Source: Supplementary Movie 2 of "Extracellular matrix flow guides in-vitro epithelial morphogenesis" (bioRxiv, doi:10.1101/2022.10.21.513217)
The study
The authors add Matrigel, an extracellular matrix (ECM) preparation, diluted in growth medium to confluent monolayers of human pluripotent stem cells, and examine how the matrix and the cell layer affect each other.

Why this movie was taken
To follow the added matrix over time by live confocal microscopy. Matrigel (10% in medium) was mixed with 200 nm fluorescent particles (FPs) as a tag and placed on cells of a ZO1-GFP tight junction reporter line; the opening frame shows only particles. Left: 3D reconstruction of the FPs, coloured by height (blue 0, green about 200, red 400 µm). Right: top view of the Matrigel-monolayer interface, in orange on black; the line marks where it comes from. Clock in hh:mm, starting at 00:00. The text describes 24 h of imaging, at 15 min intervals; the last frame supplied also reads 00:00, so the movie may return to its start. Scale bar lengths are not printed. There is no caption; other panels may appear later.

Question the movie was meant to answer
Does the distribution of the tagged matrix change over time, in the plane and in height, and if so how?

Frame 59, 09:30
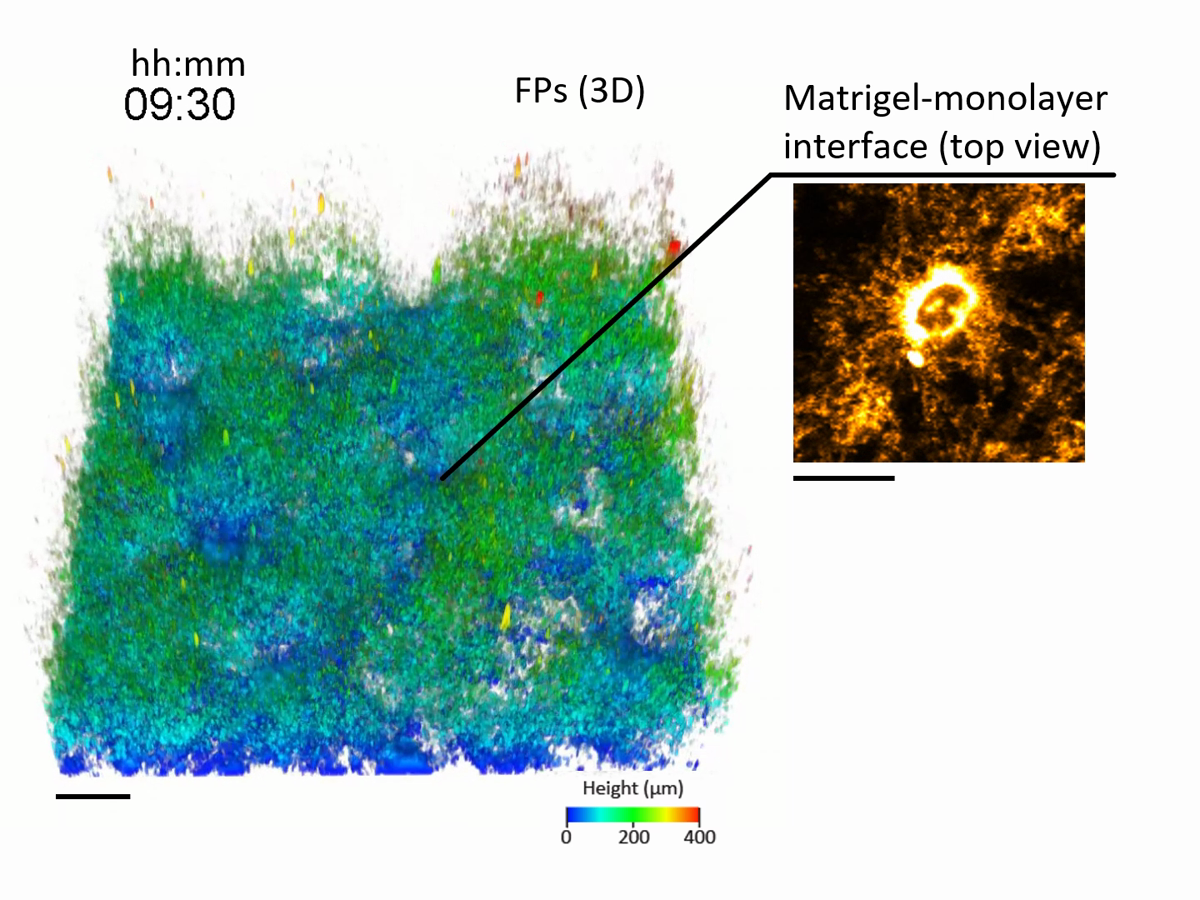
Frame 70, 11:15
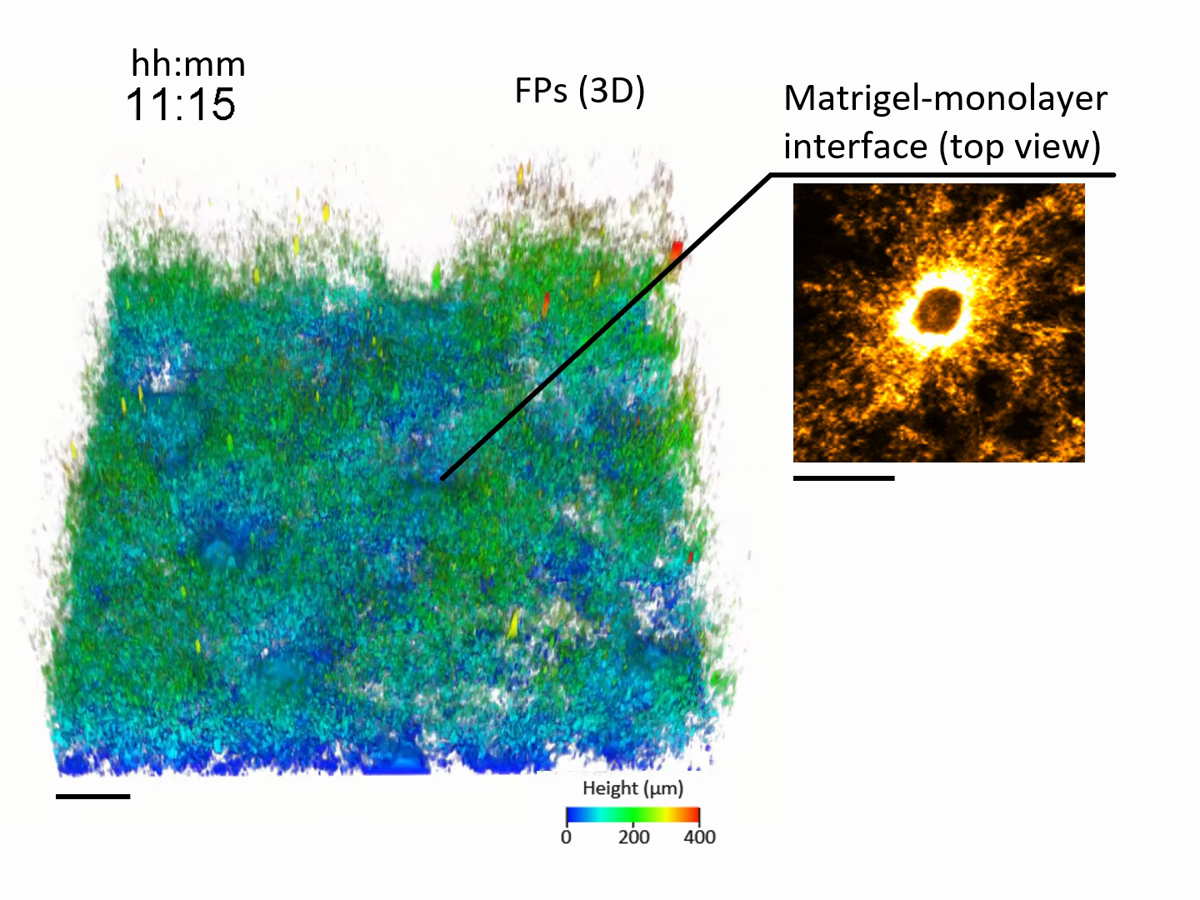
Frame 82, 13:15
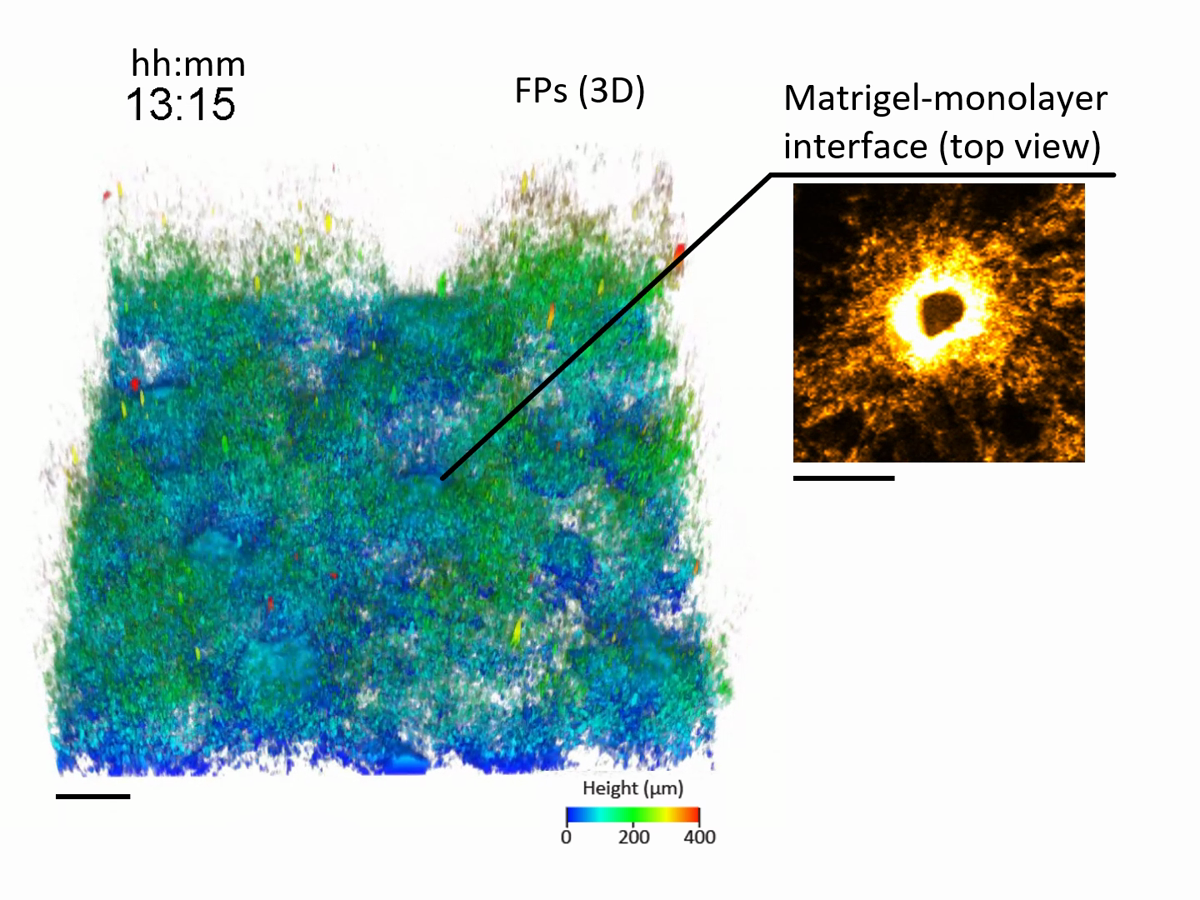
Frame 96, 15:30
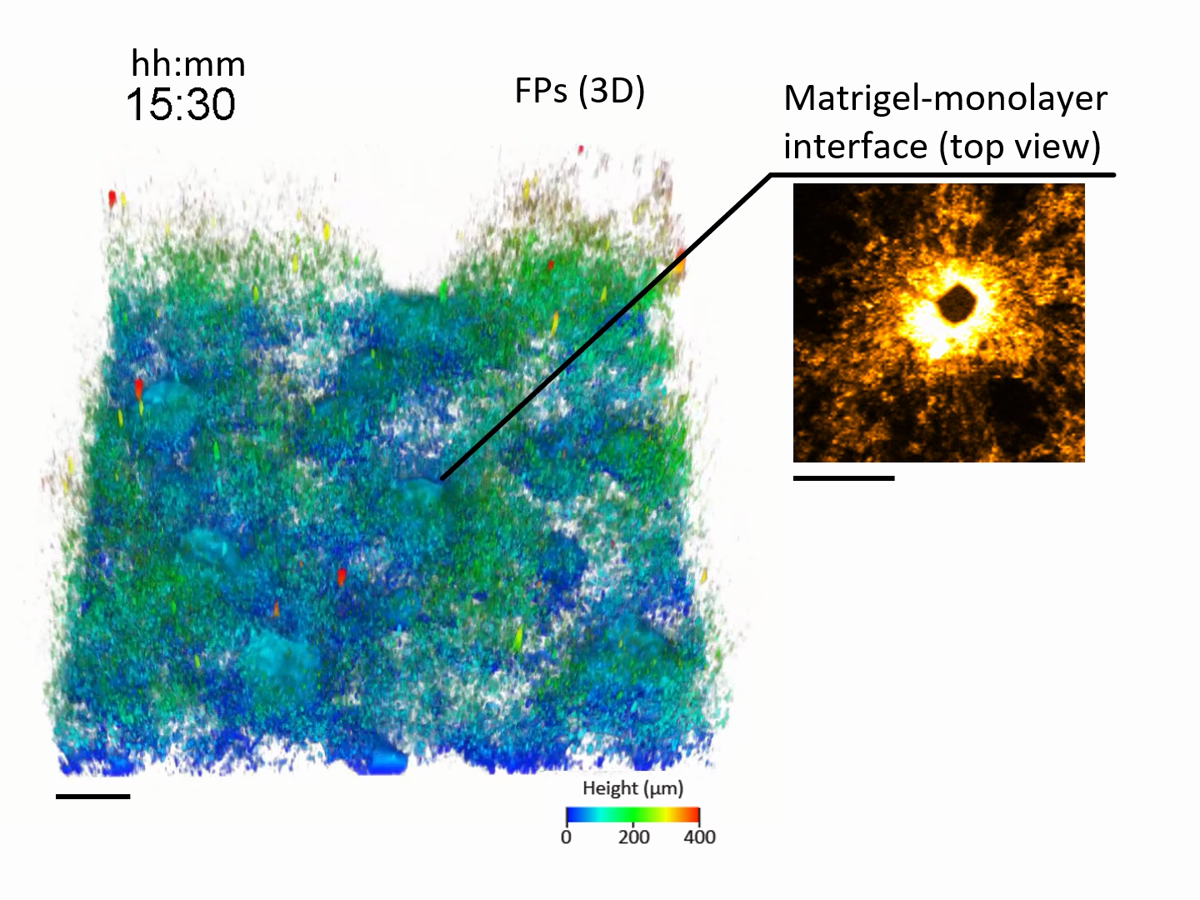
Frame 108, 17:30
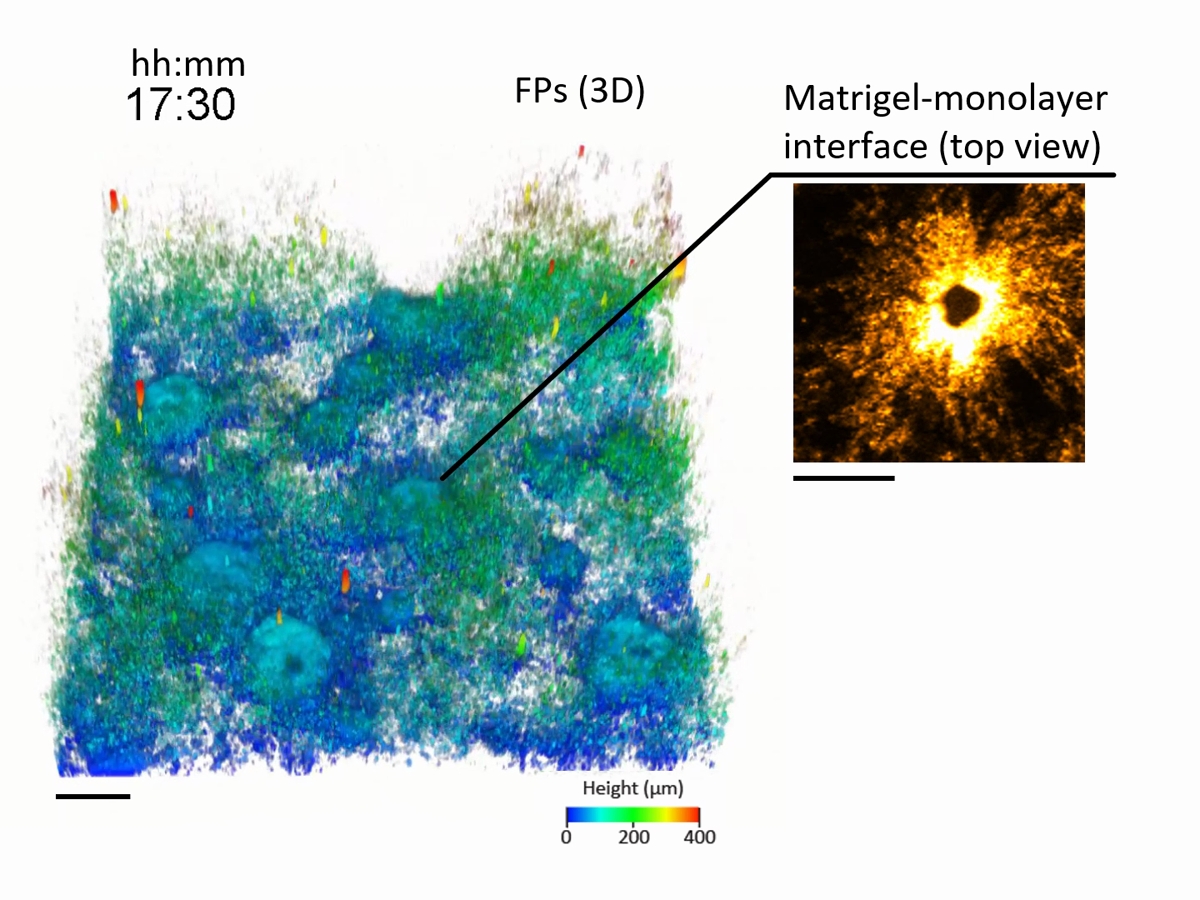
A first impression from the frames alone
A dark gap stays almost in place for about five hours while matrix around it streams inward. From about 10:45 to 16:30 the gap remains at nearly the same distance from the ring, although inward movement of a few per cent of the field width per hour should have carried a simple hole well inward. The gap is therefore not a passive void in a moving sheet. It could be a watershed where matrix is pulled apart between the ring and a neighbouring collector, or a fixed obstacle such as a cell patch that does not bind matrix. Strands run beside it toward the ring, which suggests that matrix passes around it.

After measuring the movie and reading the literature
Matrix gap widens where the flow stalls
In one gap beside one ring, the dark area stays in place and grows about fivefold because matrix on its near side is pulled to the ring (stretching in 20 of 21 intervals) while matrix on its far side mostly stalls, which fits the divergence zones between domes that the paper already describes.

When Matrigel is laid on a pluripotent monolayer, the cells pull it into rings above domes. The first reader noticed a dark gap beside one ring that seemed to stay still for five hours while matrix streamed past, and asked whether it was a watershed or an obstacle.

What could not be tested comes first: no cell channel is shown, the matrix beyond the panel edge is unseen, and this is one gap beside one ring. The test for outward flow on the far side came out mixed.

The gap is real but needs a better description. With duplicate frames removed, two gaps are present at 10:45. The inner one is carried toward the ring and closes by about 12:30, as a passive hole should. The outer one is found at 24 of 24 time points to 16:30. Its centre comes in from 143 to 119 px from the ring, then stalls, while its area grows about fivefold. Its near edge advances about 48 px while its far edge shifts slightly outward. It widens; it is not static.

Local flow explains this. A tracker checked on synthetic shifts shows the two sides separating at 11.9±1.4 px/h, in 20 of 21 intervals, whatever correlation cut-off is used. Directions on the left of the ring show none. The far side, however, moves truly outward in only 10 of 21 intervals, 5 of 8 of them after 14 h, and is close to still in the ring's frame. So stretching is seen; pulling by a second collector is inferred. Two further results weaken a simple story: the upper right also stretches, less steadily, and dark sectors on the left do not stretch at all, so a dark area is not by itself a divergence zone.

A fixed non-binding patch is unlikely, because the site held matrix for most of the first ten hours and the gap grows, but it is not excluded. Many other toroids surround this one, and Supp. Fig. 5 looks like the same field mirrored, with toroids below and to the right, a match made by eye. The other four movies have no comparable view.

The paper already states the general result: divergence points lie between domes, with splitting streamlines in Fig. 1c, low particle signal and high divergence midway between domes in Fig. 3, and cleared spaces at 48 h in Supp. Fig. 3. The history of one gap is what it leaves out, a small addition to a published mechanism.

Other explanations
1. Far wall simply anchored or outside the ring's reach, with no competing collector (about 0.2). For: far velocity near zero, outward in only 10 of 21 intervals, 9 of 21 in the ring's frame. Against: outward on average after 14 h.

2. Fixed obstacle or non-binding cell patch (about 0.05). For: position stalls, neighbouring strands stream past. Against: the site carried matrix in earlier hours (25-102 through 0-9 h, 34-46 at 9-9.75 h, 4-8 from 11.25 h); its area grows and its edges move at different speeds. Not excluded without ZO1 or integrin images.

3. Passive void in a uniformly moving sheet (about 0.02). Advection in the measured local flow put the centroid at (220,208) by 16.5 h; observed (227,227). Passive transport in the LOCAL stretching flow does explain the near edge.

4. One gap closing, another opening (the stated refuter): partly true, inner closes while outer grows, but both exist at frame 67 and the outer is present at 24 of 24 time points.

5. Artefact of drift, focus or display (about 0.03): jitter cancels in the difference; a local departure of the optical plane from the matrix is untested.

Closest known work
Nearest: the source preprint 10.1101/2022.10.21.513217, opened. Same system and process (divergence and particle depletion between domes). What is left as new is only the time course of one gap: inner hole swallowed, outer one widened fivefold. PMC3365023 (ECM texture in avian embryos), passages opened: regional, changing ECM texture; no gap or watershed in the passages read. PMC11087055 and PMC4571640, search listing only: cell flow in gastrulation, and MDCK on viscous Matrigel. No closer paper in six searches.

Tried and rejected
A truly counter-flowing far wall: only 10 of 21 intervals, 9 of 21 in the ring's frame, so not claimed. Darkness as a sign of stretching: rejected, as dark sectors at 180-240° do not stretch. Stretching unique to the gap: rejected, as 300-330° also shows it in 16/21 and 14/21 intervals. Looser thresholds merge the gap with the lower-left dark area at some times. Axis edges after 17.5 h are unreliable because the gap leaves the fixed axis. Far-wall feature tracks mostly ended at the panel edge. Micrometre values were not claimed. The match to Supp. Fig. 5 is by eye.

